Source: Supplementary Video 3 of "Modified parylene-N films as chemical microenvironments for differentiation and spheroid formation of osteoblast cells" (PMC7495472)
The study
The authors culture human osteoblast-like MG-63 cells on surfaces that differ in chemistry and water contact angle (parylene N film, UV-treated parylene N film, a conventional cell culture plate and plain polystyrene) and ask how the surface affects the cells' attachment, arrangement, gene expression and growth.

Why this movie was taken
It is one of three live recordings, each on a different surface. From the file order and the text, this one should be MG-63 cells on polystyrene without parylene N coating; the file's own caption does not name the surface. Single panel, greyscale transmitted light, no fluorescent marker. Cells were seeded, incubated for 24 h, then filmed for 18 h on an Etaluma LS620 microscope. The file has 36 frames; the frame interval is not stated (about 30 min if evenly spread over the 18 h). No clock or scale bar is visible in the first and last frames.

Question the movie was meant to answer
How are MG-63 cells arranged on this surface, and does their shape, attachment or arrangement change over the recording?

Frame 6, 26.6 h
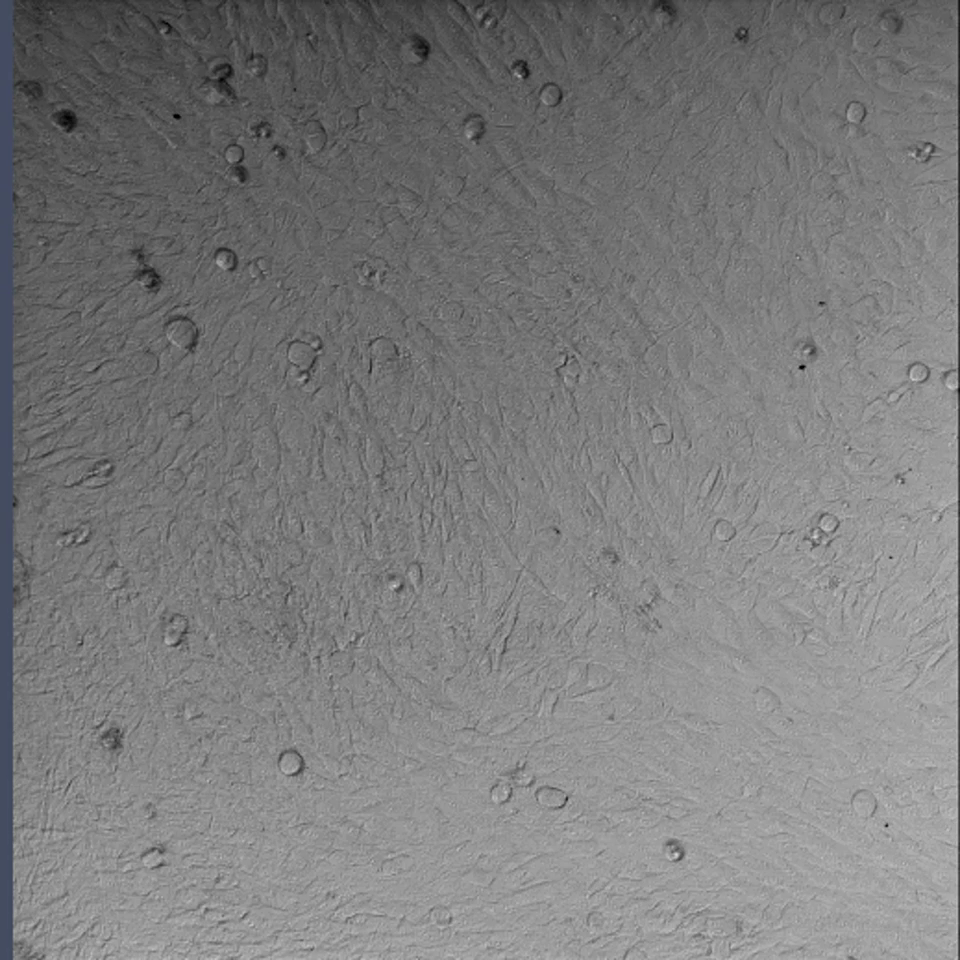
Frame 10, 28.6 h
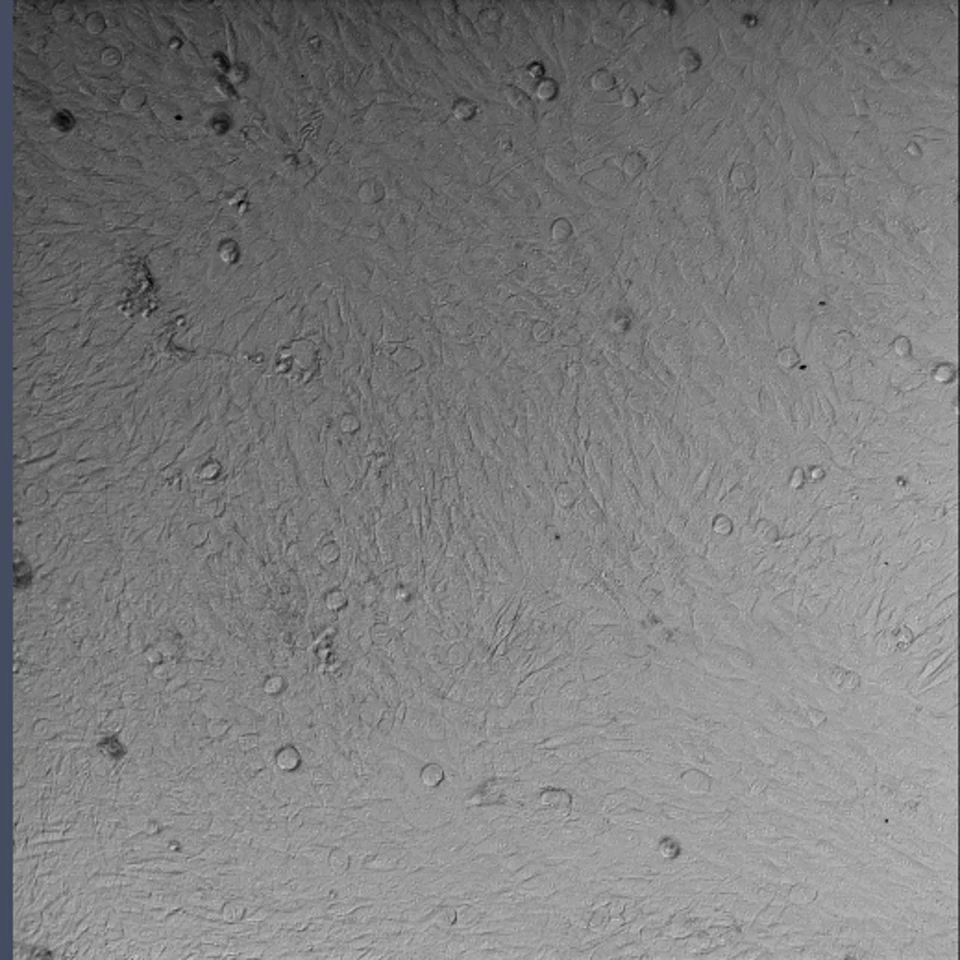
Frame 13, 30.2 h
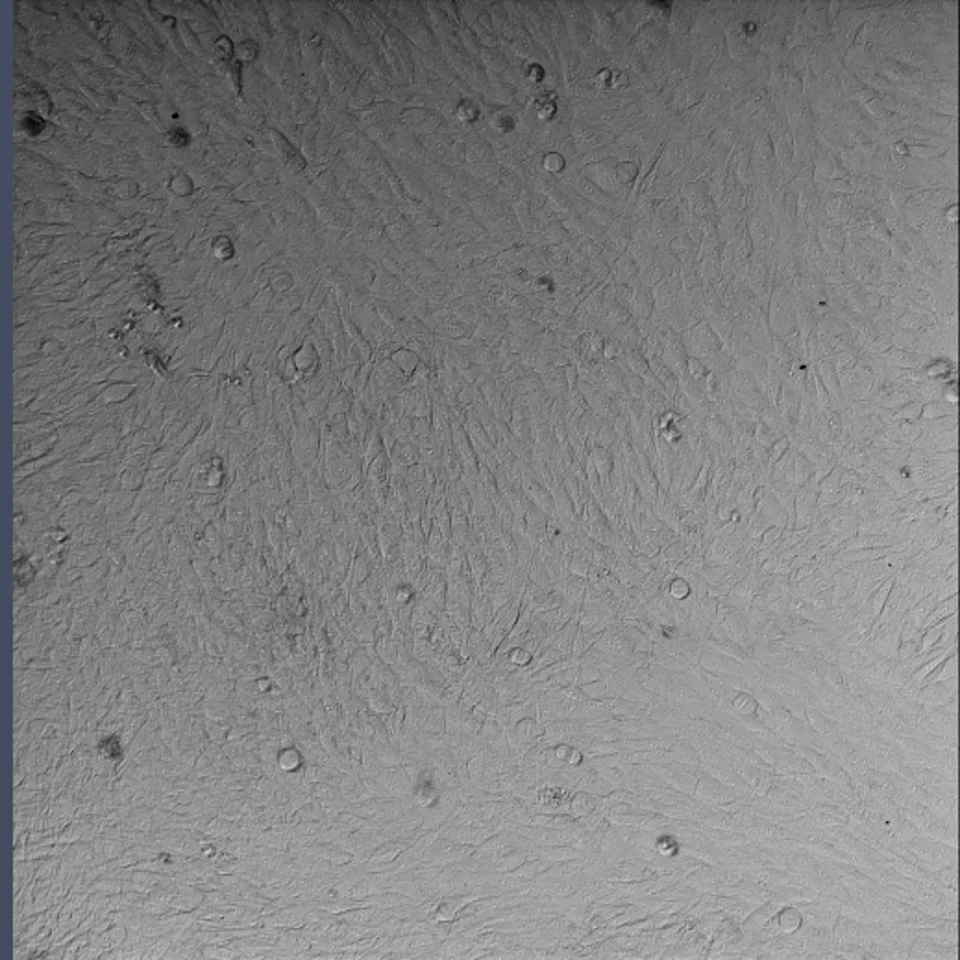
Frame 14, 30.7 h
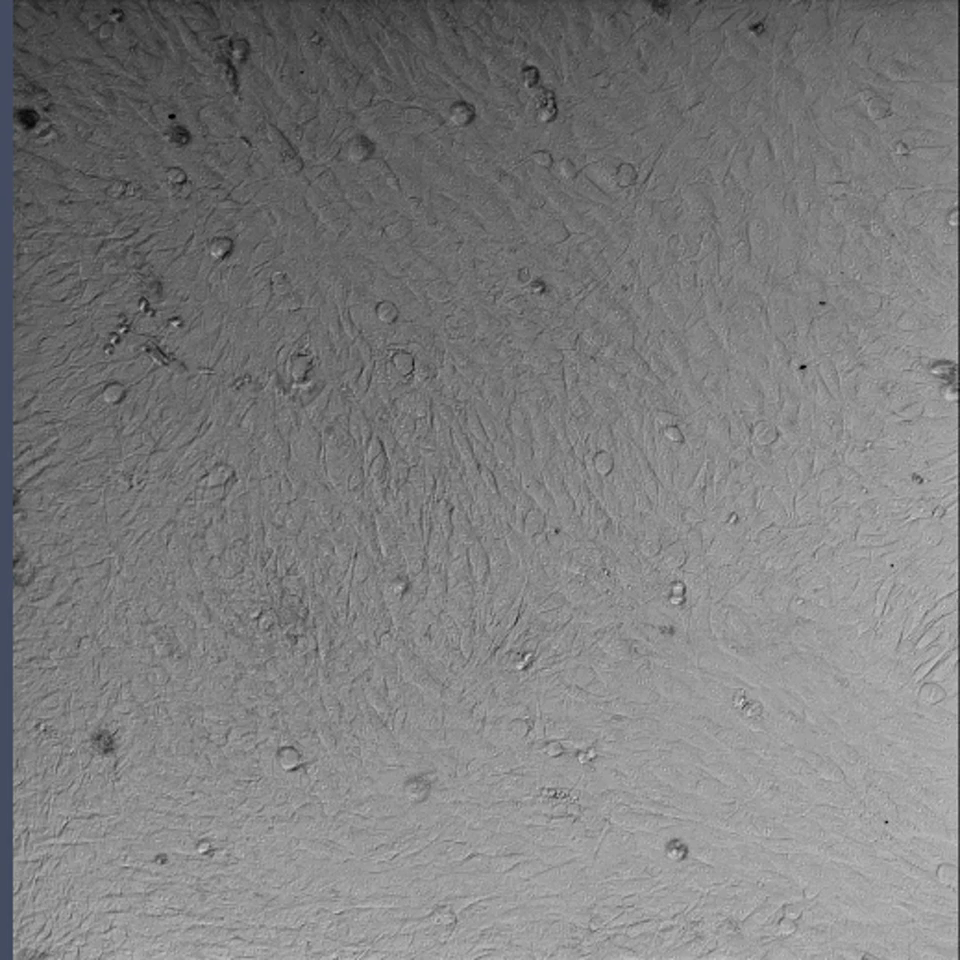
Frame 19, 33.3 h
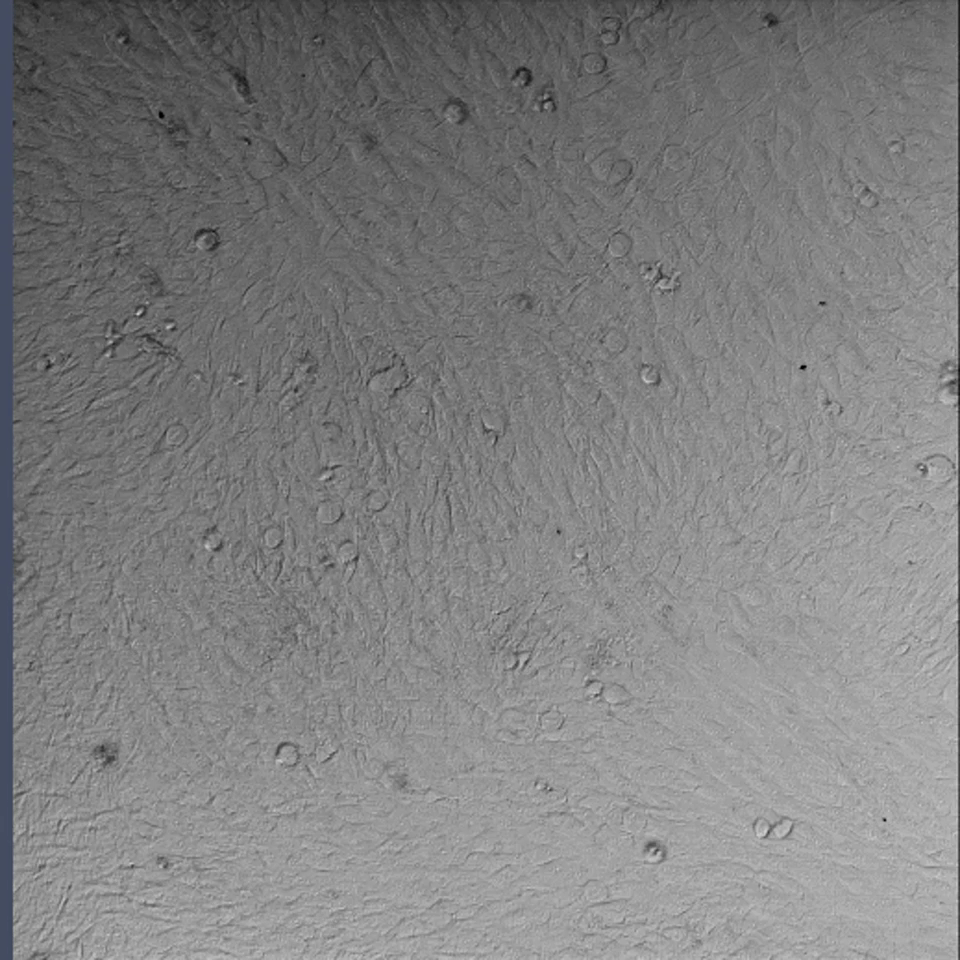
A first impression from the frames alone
Dying cell draws out a beaded strand that reaches a second compromised cell, which collapses about two to three hours later. Seen: a smooth round cell becomes a bleb cluster by 27.1 h and has a process by 27.6 h. By 28.6 h a thin beaded strand reaches the left-centre cell, while the bleb cluster has shifted the opposite way, on to a granular neighbour. The strand stays as a row of beads to about 32 h. The left-centre cell loses most of its blebs by 29.7 h, wrinkles by 30.7-31.2 h and is remnants by 31.7-32.2 h. Established: apoptotic cells can form beaded protrusions, best described in leukocytes. Inference: the strand may be a true apoptotic protrusion, a tether stretched between two adhesive points, or debris dragged by crawling neighbours. It could also carry material or tension to the second cell. That cell was already abnormal at 24.0 h, so a causal link is weak; the length and the apparent target of the strand are the unusual part.

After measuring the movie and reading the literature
Dying cell leaves a string of beads
In a crowded sheet of bone-tumour cells, one cell broke into bubbles and left a thin, beaded string pointing at another sick-looking cell, but contact was not shown and two similar cells without a string also broke up, so there is no evidence that the string killed it.

Contact between the strand and the second cell is not shown, and continuity of the strand is only borderline once random paths are given the same freedom (p 0.065-0.09 in frames 9-10, 0.14-0.16 in frames 11-13). The tests that would settle its origin, minute-scale imaging with membrane and death markers, cannot be run here.

What is seen is one event. A round MG-63 cell breaks into blebs at frame 7, has a process with a swollen tip at frame 8, and by frames 9-10 a thin line with beads extends about 95 px, three rounded-cell diameters. From frame 11 it is a broken row that shifts sideways and remains to frame 18. Drift and repeated frames are excluded. A gap of about 12 px remains at frame 10. A line joining the cell at frame 11 is not continuous with the nearest bead, and a compression artefact is not excluded.

What made it is untested. The refractile mass moves up-left to a granular neighbour while the other end stays to the right, which suggests a remnant stretched between attachments and broken; I put this at about 50%. Against that, the tip was present before the mass had moved far, and the strand crosses the local cell axis. Debris from more than one object lining up by chance (about 25%) gained weight from the path test and from separate beads at frame 9. A true beaded protrusion as in monocytes remains at about 17%.

The link to the second death is unsupported. That cell blebs from frame 1, shrinks at frame 14 and is fragmented at frame 15. Two of two comparable bleb- or crescent-bearing cells without a strand also broke up, at frames 11 and 15-16. None of four smooth spheres did, so rounding alone does not predict death, but these are poor matches. With one strand-side cell there is no causal test. Its disc and crescent could mean a cell inside another, also untested.

A strand toward another rounded cell was seen at 1 of 7 lasting bead clusters inspected in the main movie; a linear bead row at 2 of 7. It was seen at 0 of 8 sites in Video 2; Video 1 cannot test it. All six figures were opened and none shows it; the text says only that a monolayer was sustained. The nearest known result is the beaded protrusion of apoptotic monocytes; what is left is one unmarked example in MG-63.

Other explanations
(a) True beaded apoptotic protrusion, about 17%. For: swollen tip at frame 8, bead-on-string form, length within the up to eight cell lengths seen in THP-1. Against: single strand, 1 of 7 clusters, simultaneous movement of the mass, and no marker.
(b) Chance alignment of debris from more than one object, about 25%. For: small ring-like object at (230,385) in frame 7; beads at (250,362) already separate from the tip in frame 9; best-path continuity p 0.065-0.16. A random endpoint in frame 10 lies within 30 px of one of 32 rounded bodies listed by eye 11% of the time, and 16% of directions from the first cell do so, so pointing near some rounded body is not rare. The real end is about 36 px from the second cell's centre and falls outside that 30 px rule. Against: line looks near-continuous in frame 10.
(c) 'Footprint of death', about 5%. Against: it stays within the original cell boundary; this strand does not.
(d) Strand kills or pulls apart the second cell, about 3%. Against: no shown contact, prior abnormality, 2 of 2 comparable cells without a strand also collapsed.
Second cell alone: entosis or engulfment is possible from the disc and crescent, untested.

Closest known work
Nearest: PMC4490561 (passages opened): beads-on-a-string protrusions from apoptotic THP-1 monocytes, up to eight cell lengths, in about 45% of cells that had blebbed. Same: beaded strand after blebbing that breaks into beads. Different: monocytes, many strands at once, 2-min imaging, annexin V.
PMC12528690 (opened): adherent apoptotic cells (A431, HUVEC, MEF, HeLa) leave attached membrane that rounds into vesicles of about 2 um. Same: adherent cells and residual beads. Different: within the original outline; it also reports that MEFs do not readily form apoptopodia.
PMC5624876 (opened): entosis in A431 and MCF7 monolayers; relevant to the second cell only.
PMC7210108 (abstract only): infected monocyte apoptotic bodies as carriers; no transfer shown here.
Left as new: one unmarked MG-63 example in a confluent monolayer. No report for MG-63 was found.

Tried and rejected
Fixed-path texture test: too favourable, replaced by the best-path test, which weakened the claim. Automatic bead-row detector missed the known strand at frame 10 and fired on texture, so its counts are unused. Compression-block test inconclusive. Chance-of-pointing test: its 30 px rule does not count the real target, so it only gives a rough base rate. One-frame bubbly clusters that vanish or leave two bodies look like divisions and were not counted as deaths. Smooth spheres survived (0 of 4 collapsed) but are poorly matched to the second cell, which blebbed from the start.

